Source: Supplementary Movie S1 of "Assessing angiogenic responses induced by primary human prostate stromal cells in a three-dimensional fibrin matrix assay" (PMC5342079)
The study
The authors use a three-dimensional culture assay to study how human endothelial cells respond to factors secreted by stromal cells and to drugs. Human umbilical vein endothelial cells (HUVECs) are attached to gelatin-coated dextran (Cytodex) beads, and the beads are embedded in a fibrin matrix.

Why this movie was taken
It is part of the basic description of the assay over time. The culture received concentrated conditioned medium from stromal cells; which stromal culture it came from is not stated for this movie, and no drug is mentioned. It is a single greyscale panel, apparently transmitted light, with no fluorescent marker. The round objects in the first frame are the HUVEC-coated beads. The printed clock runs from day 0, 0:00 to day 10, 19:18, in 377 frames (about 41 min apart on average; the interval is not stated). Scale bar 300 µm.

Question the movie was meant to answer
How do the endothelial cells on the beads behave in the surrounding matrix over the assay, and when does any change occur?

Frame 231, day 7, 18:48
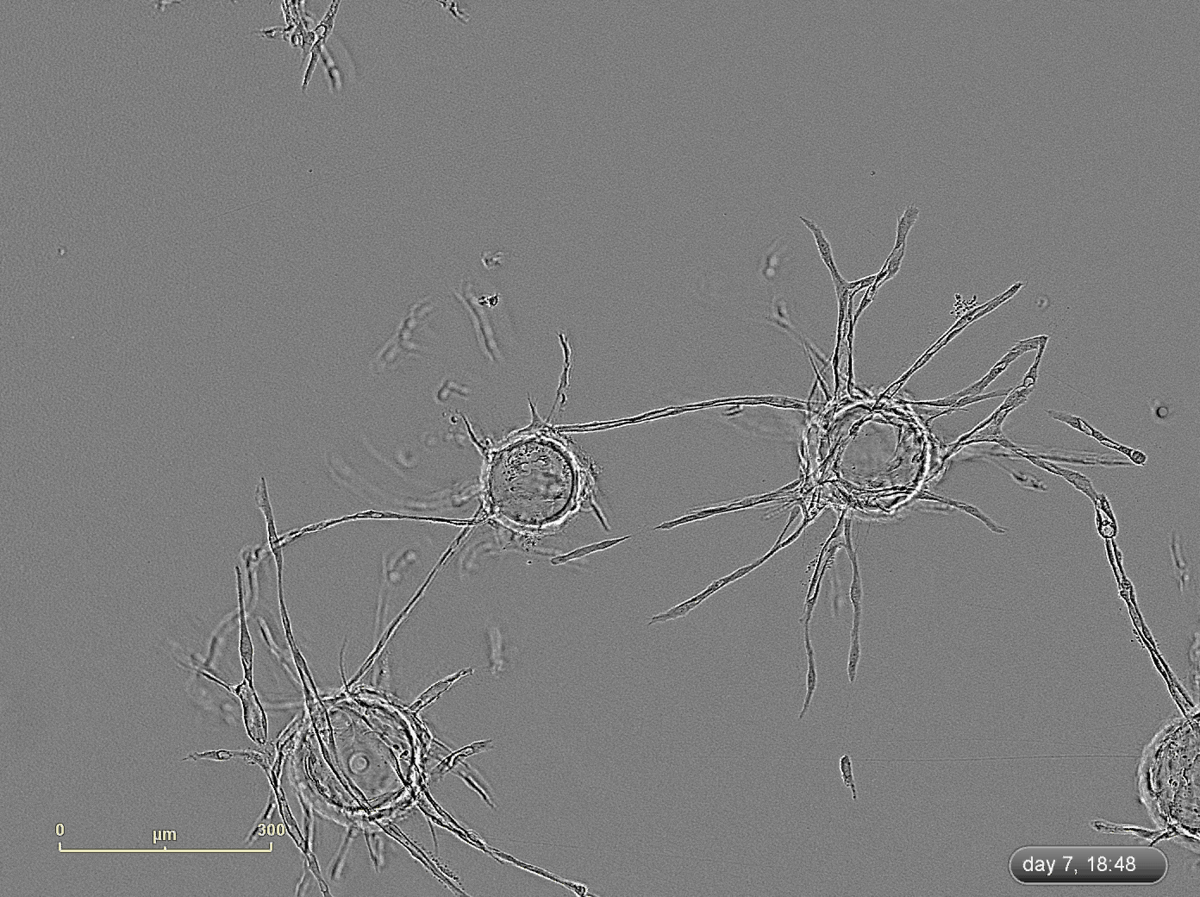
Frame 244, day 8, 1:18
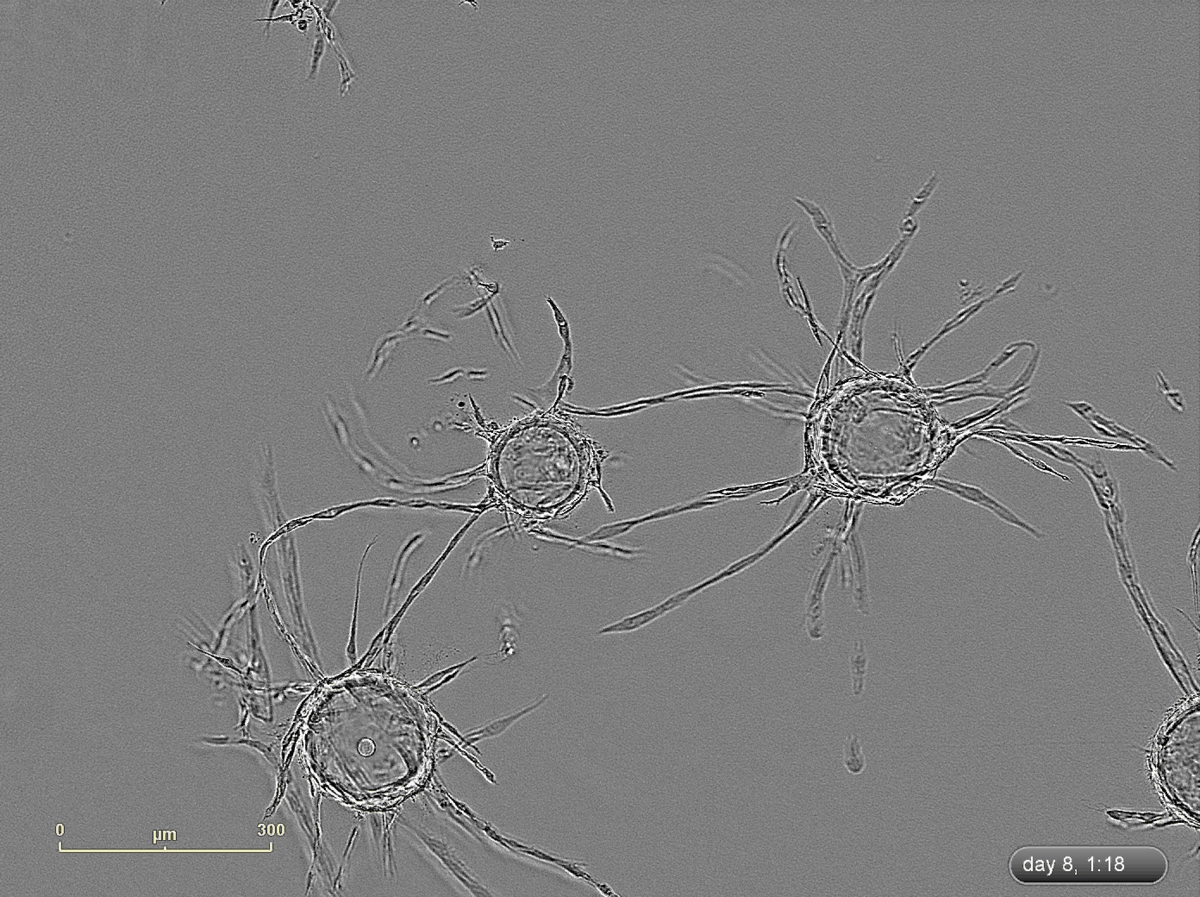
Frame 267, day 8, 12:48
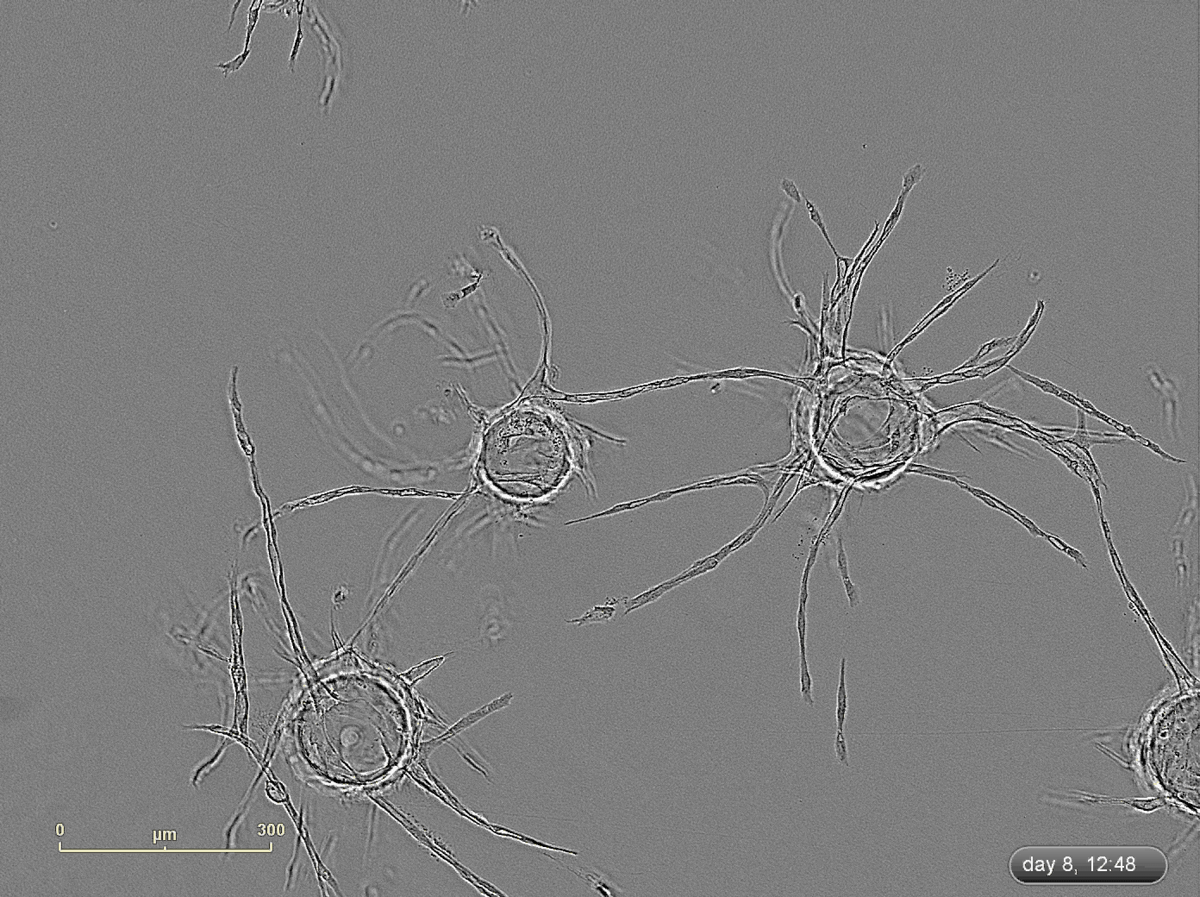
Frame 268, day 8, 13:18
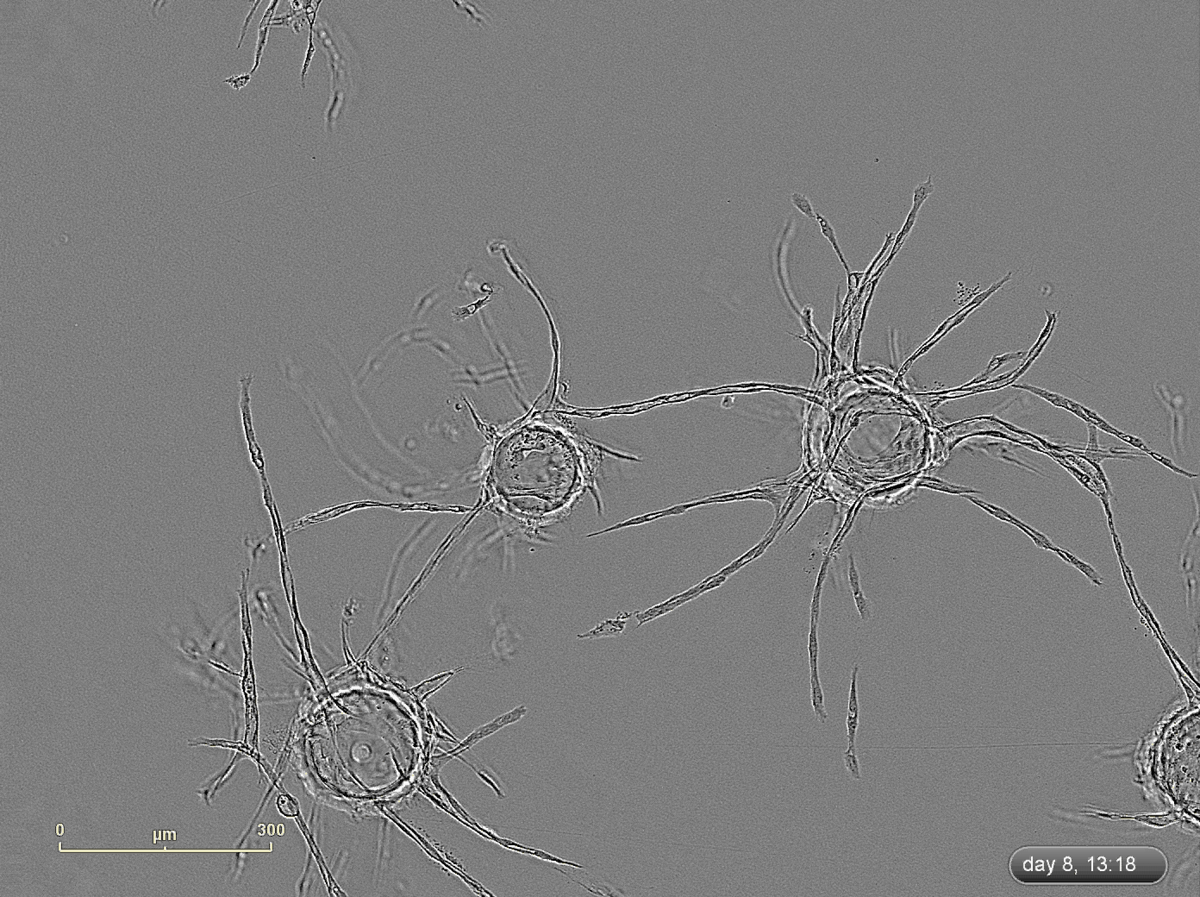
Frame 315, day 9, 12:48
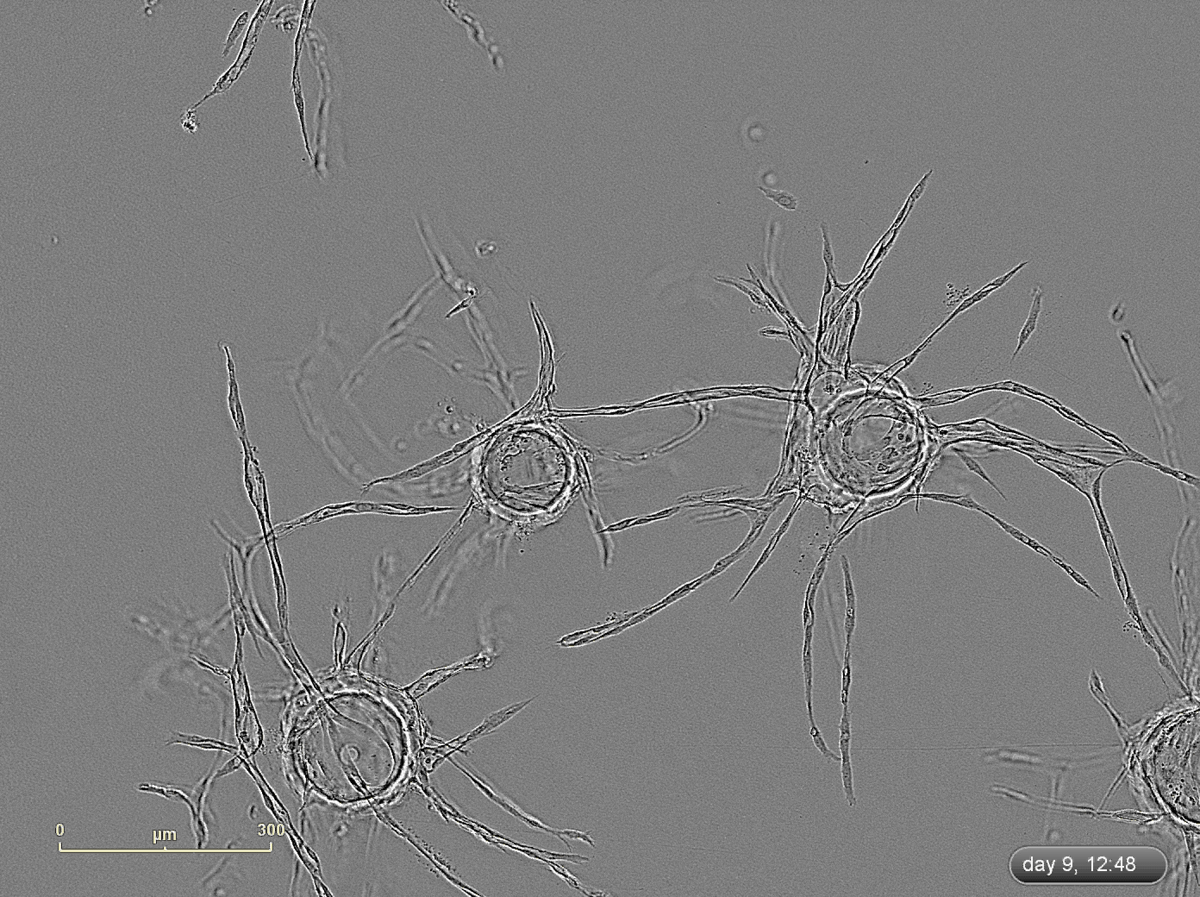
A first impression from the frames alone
Two sprouts meet at their tips and the loop narrows until they look like one sprout. The tips meet by about frame 225. The enclosed gap is then an open loop (231-236), a shorter rounded loop (244), a lens (247-258), a slit (267-268), and one strand with a single leading tip by 279. This ordered narrowing looks like two sprouts adhering along their length, which would thicken and reinforce a sprout rather than add a mesh to the network. The sequence is seen. Zippering through junctions, or closure by contractile tension, is inference. The known role of VE-cadherin in endothelial adhesion makes it plausible.

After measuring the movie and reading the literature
Joined sprouts swap parents as their loop closes
In one event, two blood-vessel-like sprouts meet at their tips and the gap between them shuts over about a day, but a third sprout first divides the loop and one arm breaks from its own base, so the joined tip changes parent.

This is one event in one movie, and nothing in it tests mechanism: there is no depth imaging, junction label or inhibitor, and the only other file is identical.

The first reader saw two neighbouring sprouts meet and the loop between them close into one strand. Closure is real, but it is more than a simple zip. Two separate tips touch at frames 224-225, on day 7, enclosing about 4450 µm². Projections from the base of the upper sprout then cross the loop and, by 239-241, divide it in two. At 253-254 the lower arm's original neck, on a long neighbouring vessel, parts. The proximal gap opens. The joined tip has changed parent and now belongs to the upper sprout. That it stays in place without its own base suggests real attachment, which is an inference.

Only the distal gap closes, from 859 px² at frame 240 to 79 at 262. The trend is strong at two thresholds and not significant at a third, where the outline leaks. The gap shrank as fast before the neck broke as after, so released tension is unlikely to be the main cause. It reopens slightly at 266-270, when the upper arm is a rounded cell on a thin process, and is shut by eye at about 275-278; a free spur appears later. The last step may therefore be adhesion, or one arm letting go and settling on the other.

The strand joins another segment at 285-288. Its leading cell is freed by 301 and recaptured from about 350. So it becomes a network link. Whether it is also reinforced is open: I first read the width as returning to baseline, but denser sampling shows it wider than the original sprout in four of five later periods (about 16-18 against 12 px), with a dip to 12.5. An unmerged sprout thinned, while a bridge with no local loop collapse widened, so merging cannot be named as the cause.

Closure is not general here: of three contact-formed loops followed, one closed and two stayed open.

The source paper describes late anastomosis and shows an end-to-end join; none of its five figures or the supplement shows this sequence. The nearest opened work is collateral fusion in zebrafish, proportionally commoner without flow, with related merging in mouse cornea and join-then-detach pruning. What remains new is their combination in an unperfused HUVEC bead assay, seen once.

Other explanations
Rivals overlap, so figures do not sum to 1.
1. Plain lengthwise zippering that reinforces a sprout, as sole account: 15%. For: distal gap narrows; strand wider than the upper sprout in 4 of 5 later periods. Against: loop divided by another sprout, neck breakage, reopening, later link to another segment; the bridge widened as well.
2. Arm loss in the last step (266-284): the upper arm's distal process lets go and its cell settles on the lower arm: 40%. For: rounded vacuolated body, thin process, free spur. Against: the cell remains on the strand, not on the bead.
3. Tension released by neck breakage lets the arms fall together: 15% as main cause. Against: the gap shrank as fast before the break as after (-40 versus -31 px²/frame). It may contribute.
4. Projection artefact, arms never touching: 7%. Against: both arms sharp; transfer of the tip after its neck is lost. Depth untested.
5. Drift or splicing: under 3%. The only repeated consecutive frame is 377; focus jumps at 244 and 280-281 do not set the trend.

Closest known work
Nearest, opened: PMC4401649, zebrafish subintestinal vein. Loops are removed by cross-branch regression or by 'collateral fusion' to a neighbouring branch; 14 of 74 loops (about 20%) by fusion in wild type, 13 of 36 (36%) without flow. Same: loop lost as neighbouring branches merge; unilateral detachment. Differs: vessels in vivo, not blind HUVEC sprouts.
PMC6045577 (opened): mouse cornea 'reverse intussusception', parallel vessels merging lengthwise. Perfused, imaged daily.
PMC3795766 (opened): zebrafish eye; a sprout joins, forms a Y, then one branch detaches. Same join-then-unjoin order; involves flow and cell death.
PMC8669669 (opened): chick 'coalescent angiogenesis', flow-linked merging of capillaries.
PMC10849774 (opened by keyword): HUVEC beads tracked daily, anastomoses filtered out of branch-angle analysis. PMC11767722 (opened by keyword): perfused HUVEC network pruning. PMC8489673 (abstract opening only): VE-cadherin in vessel fusion.
Left as new: the combined sequence in an unperfused bead assay, one event.

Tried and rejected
My earlier claim that the strand does not stay thicker: withdrawn after denser width sampling with controls. Neck breakage as the main driver: disfavoured by equal slopes. Looking for a second closure: the forked sprout above the bead gave no usable gap, although by eye its left tip cell also breaks away at about 264-272; two other contact-formed loops stayed open. Threshold 2.0 failed to give a significant trend. The other movie as a repeat: identical. The automatic region census was too mixed in depth to use as a rate.

